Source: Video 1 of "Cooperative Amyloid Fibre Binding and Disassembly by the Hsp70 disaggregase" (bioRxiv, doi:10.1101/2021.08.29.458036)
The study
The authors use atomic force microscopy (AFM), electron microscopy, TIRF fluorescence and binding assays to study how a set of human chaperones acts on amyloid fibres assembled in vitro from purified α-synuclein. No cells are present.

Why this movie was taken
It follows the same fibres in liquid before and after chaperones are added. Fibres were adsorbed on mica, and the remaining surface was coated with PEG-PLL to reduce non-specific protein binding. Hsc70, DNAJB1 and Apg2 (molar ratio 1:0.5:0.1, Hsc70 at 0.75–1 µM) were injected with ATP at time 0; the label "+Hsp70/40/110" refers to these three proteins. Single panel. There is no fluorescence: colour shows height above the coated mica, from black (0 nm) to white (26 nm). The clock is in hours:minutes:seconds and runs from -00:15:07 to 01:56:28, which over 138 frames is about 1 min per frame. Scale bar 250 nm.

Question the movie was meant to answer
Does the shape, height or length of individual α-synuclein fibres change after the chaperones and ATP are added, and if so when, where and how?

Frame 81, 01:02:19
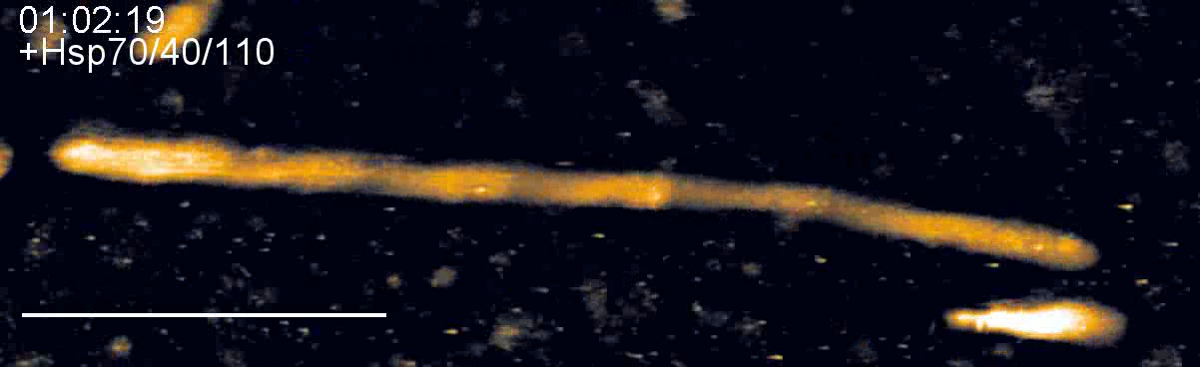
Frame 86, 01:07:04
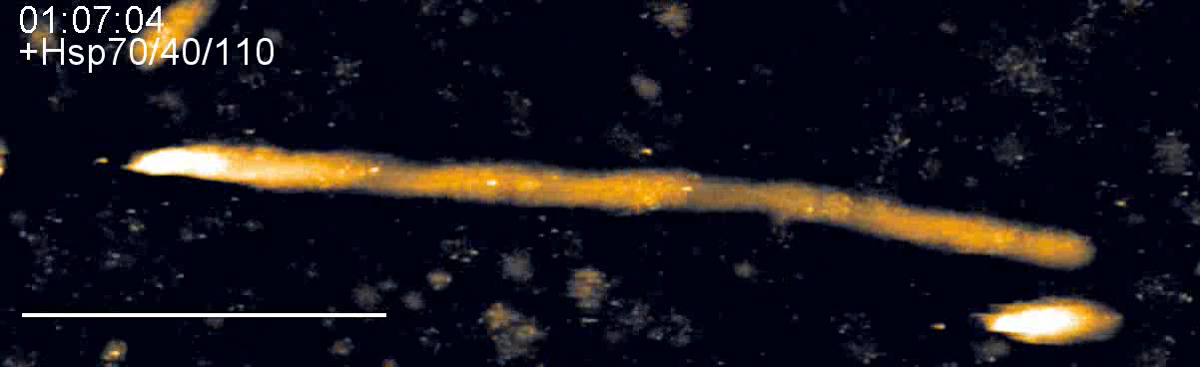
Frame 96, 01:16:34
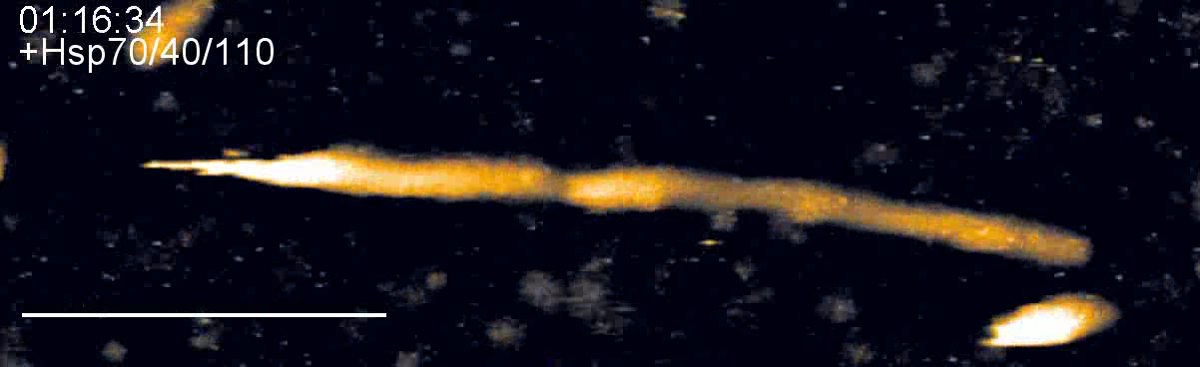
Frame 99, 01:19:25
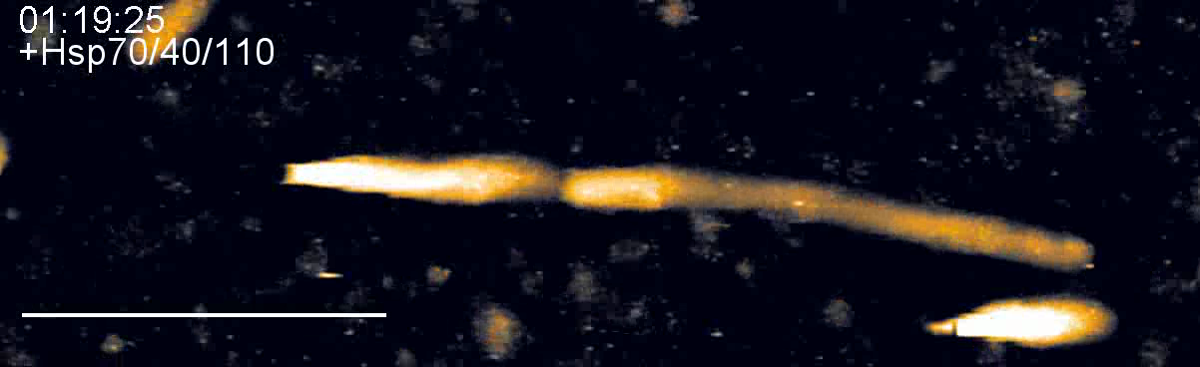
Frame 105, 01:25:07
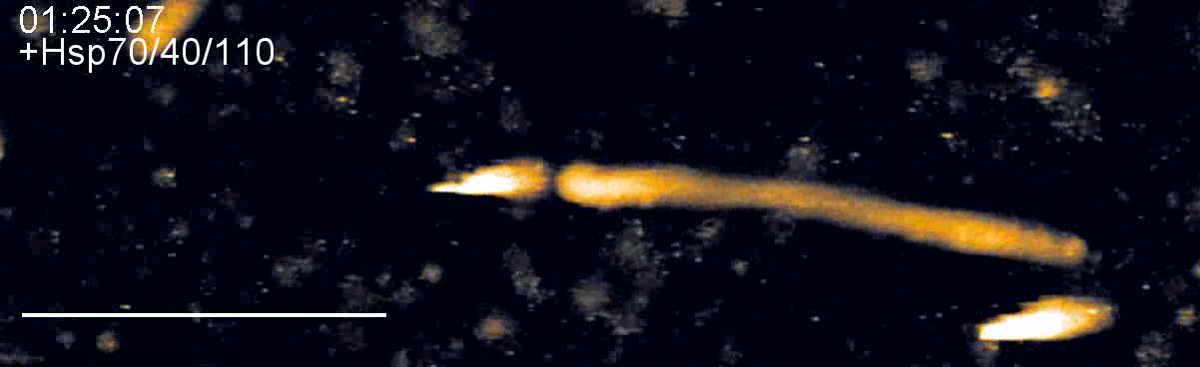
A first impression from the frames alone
A zone of abnormal height spreads inward along the fibre ahead of each loss. Seen: at 01:02:19 only about the outer 100 nm of the tall end is raised. By 01:03:16-01:07:04 the tall zone reaches 150-200 nm in, and by 01:19:25 it runs almost to the notch. Each stretch turns tall minutes before it tapers and disappears. Inference: the height may mark a cooperative front in which dense Hsc70 on one stretch loosens the core and makes the neighbouring stretch easier to load or open. The main alternative is progressive lifting off the mica, with a longer lever after each step. A moving boundary of changed state is more specific than random coating, and the notes treat the rises mostly as separate local events.

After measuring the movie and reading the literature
Fibre ends rise, often loosen, then vanish
When chaperones take apart a Parkinson's-linked protein fibre under an atomic force microscope, the end rises in steps before it is lost, as the paper already plots; in 4 of 6 lost stretches in two movies, part of the raised end also disappears and reappears, a hint that it has come loose from the surface.

The question was whether a zone of unusual height travels inward along an alpha-synuclein fibre ahead of each loss and marks a cooperative chaperone front.

The cooperative front cannot be tested here, since Hsc70 is not imaged, and the timing speaks against a steady one. The zone itself is real. Heights were stable for over an hour after chaperones were added. At 01:02:19 the outer ~100 nm rose by 3-4 nm. One frame later the zone reached ~180 nm, with the outer part beyond the 26 nm display limit. Its inner edge then barely moved for ~12 minutes. At frame 96 it jumped to ~270 nm and crept to ~328 nm, near the notch, in the same minutes as the first ~145 nm was lost. Across two movies some rise preceded loss in 6 of 6 lost segments, and the zone extended inward in 4 of 6. A raised stub beyond the notch stayed ~47 minutes without being lost.

The paper already has this. Figure 2B is a kymograph of this very fibre and shows both steps. The text says a rise precedes loss and recurs at the new end, and attributes it to dense Hsc70 clusters. A recruitment cascade is proposed in the group's 2025 paper.

One point disagrees with the paper. It rejects detachment because no extra movement or loss of resolution is seen. In this movie, after frame 81, the tip, steady to 1.7 nm before, comes and goes by up to ~57 nm and mostly narrows from over 20 to 4.5-10 nm, while the far end does not change. Counting all lost segments in both movies, part of the segment vanished and returned before loss in 4 of 6 (31-47 nm) and in none of 12 earlier-frame controls.

The counts also limit this. Two segments were lost without it. Narrowing did not repeat in Video 2's left block. One loose remnant lasted ~80 minutes, partly during poorer imaging. So loosening is neither needed for loss nor quickly followed by it. The shoulder and the stub rose, widened and did not vanish at all, as a chaperone coat would look.

My best reading is a mixture: a coat-like rise, and in some segments a partly loose end. The movement is seen; detachment, its cause and any role in disassembly are inferred. The segments come from two fibres. Raw unclipped height, trace/retrace images and labelled Hsc70 would decide.

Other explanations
(a) Cooperative Hsc70 front moving inward and easing loading of the next stretch: about 15%. For: inward extension in 4 of 6 lost segments. Against: near-static edge for ~12 min then a jump during loss; stub raised ~47 min without loss; Hsc70 not imaged.
(b) Uniform coating with no extra movement (authors): about 25% as sole cause. For: V1 frame 81, the V1 shoulder and stub, and V2 middle and right show no vanish-and-return. Against: the other 4 segments do.
(c) Pure lever lifting off mica: about 5%. Against: immobile raised shoulder and stub.
(d) Display artefact or drift: <1% for V1 (far end and far half steady); in V2 imaging quality changes near frames 62-72, so its widths are weaker evidence.
(e) Regrowth explaining tip return: very unlikely (tens of nm in one frame, no monomer added).

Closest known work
Nearest: PMC9379549 (EMBO J 2022, published version; passages opened). Same: kymograph, uniform rise of 4.2 +/- 2.37 nm before loss, coating proposed, detachment rejected. Left as new: the count of vanish-and-return (4 of 6 lost segments) and the timing of the edge jump with loss; neither appears in the passages read.
PMC11955550 (Commun Biol 2025; passages opened): ordered chaperone arrays and a proposed recruitment cascade from an exposed end; essentially the first reader's idea.
PMC8534776 (review; passages opened): tips destabilised first, then rapid unzipping with entropic pulling.
PMC12623964 (one passage opened): polymorph-dependent pathways; no height zone in it.
PMC8516981 (abstract opening only): monomer removal from fibril ends.

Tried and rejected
Row raggedness over the whole fibre was invalid (large in controls too); replaced by tip position and vanish-and-return. Tip positions after frame 95 in a check use rows fitted to the original end and are not used. The first drift check was contaminated by debris. Mean widths in a check for the V1 lost ends include vanished columns, so a check widths are quoted. A check V2 middle widths include attached particles, and V2 right rose over only part of its length. Helical link of edges (minima 130, 227, 339 nm): main edge near 180 nm does not fit. A 3 nm threshold gave 8 false calls of 2332. My first claim that loosening generally precedes loss was narrowed after a check.

